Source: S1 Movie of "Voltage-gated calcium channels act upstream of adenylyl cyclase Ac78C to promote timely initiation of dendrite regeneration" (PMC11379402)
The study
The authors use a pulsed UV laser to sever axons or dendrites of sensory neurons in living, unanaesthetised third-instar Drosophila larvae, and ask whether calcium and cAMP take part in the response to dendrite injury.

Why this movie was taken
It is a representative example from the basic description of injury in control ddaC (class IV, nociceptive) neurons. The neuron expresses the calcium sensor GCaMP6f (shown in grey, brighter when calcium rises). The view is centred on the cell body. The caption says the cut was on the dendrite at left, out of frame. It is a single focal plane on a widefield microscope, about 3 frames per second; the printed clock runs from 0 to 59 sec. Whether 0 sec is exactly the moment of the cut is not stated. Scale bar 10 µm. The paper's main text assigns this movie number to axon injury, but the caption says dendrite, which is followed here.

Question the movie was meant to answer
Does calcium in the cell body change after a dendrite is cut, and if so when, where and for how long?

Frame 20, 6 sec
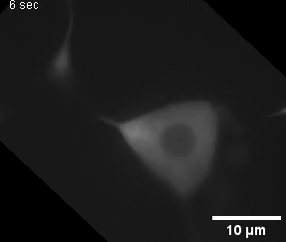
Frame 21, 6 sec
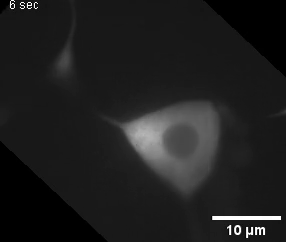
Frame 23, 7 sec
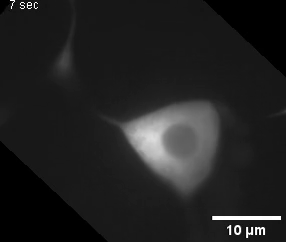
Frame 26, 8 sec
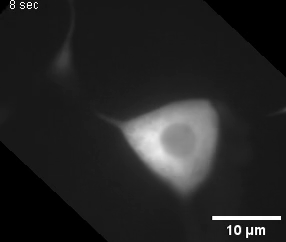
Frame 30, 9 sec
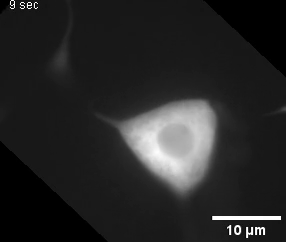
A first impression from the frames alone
Somatic calcium starts at the injury-facing corner and crosses the cell body in seconds. Frames: at 6 sec GCaMP6f is brightest just inside the corner facing the injury. That corner is thin, so its calcium must be well above the rest to look brightest there. Over the next frames the maximum moves inward to the nuclear edge and then to the thick cytoplasm below the nucleus, and the far side is last to fill (8 to 9 sec). Knowledge: pure depolarisation should open channels over the whole soma membrane almost together. Inference: a local source, or a wave arriving along the dendrite, is added to a fast electrical phase. Crossing a soma about 14 µm wide in one to a few seconds suits buffered diffusion, with or without ER release. The side that leads could tell the cell body which process was cut.

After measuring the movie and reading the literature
Calcium sweeps across neuron from injured side
After a nerve cell branch is cut, calcium rises slightly across the whole cell body and then sweeps over it from the base of the cut branch within one to a few seconds, as the source paper itself reports and scores.

The observation is real, and the paper already states it.

In the movie the cell body is steady for eighteen frames and then brightens. Timing each pixel against its own plateau gives half-rise at frame 19.5 beside the corner facing the cut, 21.2 at 6-8 um and 23.7 at 10-12 um. The other two corners, just as thin, reach half-rise only at 23.3-23.8. The brightest spot moves inward over five frames. About 1.3 s separates the two sides at half-rise, and filling takes about 4 s.

Some measurements narrow the claim. The far side already rises about 0.8-1.1-fold in frame 19, so the front rides on a small global rise. The far rim is not last; the nucleus and nearby interior are. In the axon-cut movie the far end likewise precedes the middle of the soma. Timing is therefore not a simple function of distance.

The first reader's main refutation was that the same corner might lead wherever the cut is made. In 3 of 3 GCaMP movies the leading end is the cut end: left, bottom (axon) and right, the last in a dimmer Ca-alpha1D RNAi cell. The authors' four S1 Fig examples agree by eye, but were chosen for a clear wave. About 80% of control cells were scored as waves, so roughly one in five was not. No cell was cut at two sites, and no calcium-insensitive channel exists, so neither of those tests could be run. The cAMP movie was too slow to serve as an optical control.

The interpretation is partly supported. A fast global phase plus calcium from the base of the injured neurite fits best. Sham soft cuts give no rise. ER release is disfavoured by RNAi and ER-lumen imaging, though these are soma averages and do not measure wave timing. Voltage-gated channels carry much of the dendrite-injury rise, yet about half of Ca-alpha1D or Ca-alpha1T RNAi cells keep a dimmer wave. Buffered diffusion is inference: the front slows on one path and hardly on another, and far ends leading the middle speaks against diffusion alone. That the cell uses the leading side as information is untested.

The source text describes a slight global rise followed by a wave from the base of the injured neurite; S6 Fig counts it and S1 Methods defines it. Main Figs 1, 2 and 4 plot only averages. Per-pixel timing in three cells is all that is added. Novelty and interest are low.

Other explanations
1. Electrical entry only, with more channels or more surface per volume in thin corners: about 12%. For: far rims and far ends precede the interior, so surface-to-volume does contribute. Against: other corners of the same soma lag the cut corner in 3 of 3 movies. Channels concentrated near whichever neurite was cut are not excluded without two cuts in one cell.
2. ER-release wave: about 10%. For: knockdown strength unknown, and soma-average peaks do not measure wave timing. Against: ER RNAi and ER-GCaMP negative.
3. Focus or thickness artefact: under 3%. For: sharpening at frames 18-20. Against: order survives normalisation and repeats with other cut sites. No calcium-insensitive channel exists to close this.
4. Direct laser light or off-target damage: under 2%. Against: signal lasts tens of seconds; sham soft cuts do not raise calcium.

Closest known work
Nearest: PMC11379402, the source itself (opened): same wave, same global-plus-wave reading, and ER and VGCC tests; all that is left as new is per-pixel timing in three of its movies. PMC8390926 (opened in passages): laser lesions of class IV neurons raise GCaMP6f in dendrites, axon and soma, partly through Ca-alpha1D, with dendritic signals faster than 2 mm/s; it measures ROI averages and no front within the soma in the passages read. PMC8706492 (review, opened in passages): retrograde calcium front to the soma after axotomy, perhaps reinforced by ER and not simple diffusion; axon, not dendrite. Earlier axon-wave papers cited by the source were not opened.

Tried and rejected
First hand-placed ROIs missed the corner and sat on the blurred lower edge, giving late rises; replaced by a segmented, eroded soma and corner ROIs. Raw pixels within 2 um of the S2 tip lag the next bin, probably edge and motion effects, and are reported rather than dropped. Flamindo2 S4 Movie tried as an optical control and rejected: too slow and a different reporter. Five searches found no other paper on a front within the soma after dendrite injury; they match titles and abstracts only, so this is weak evidence.

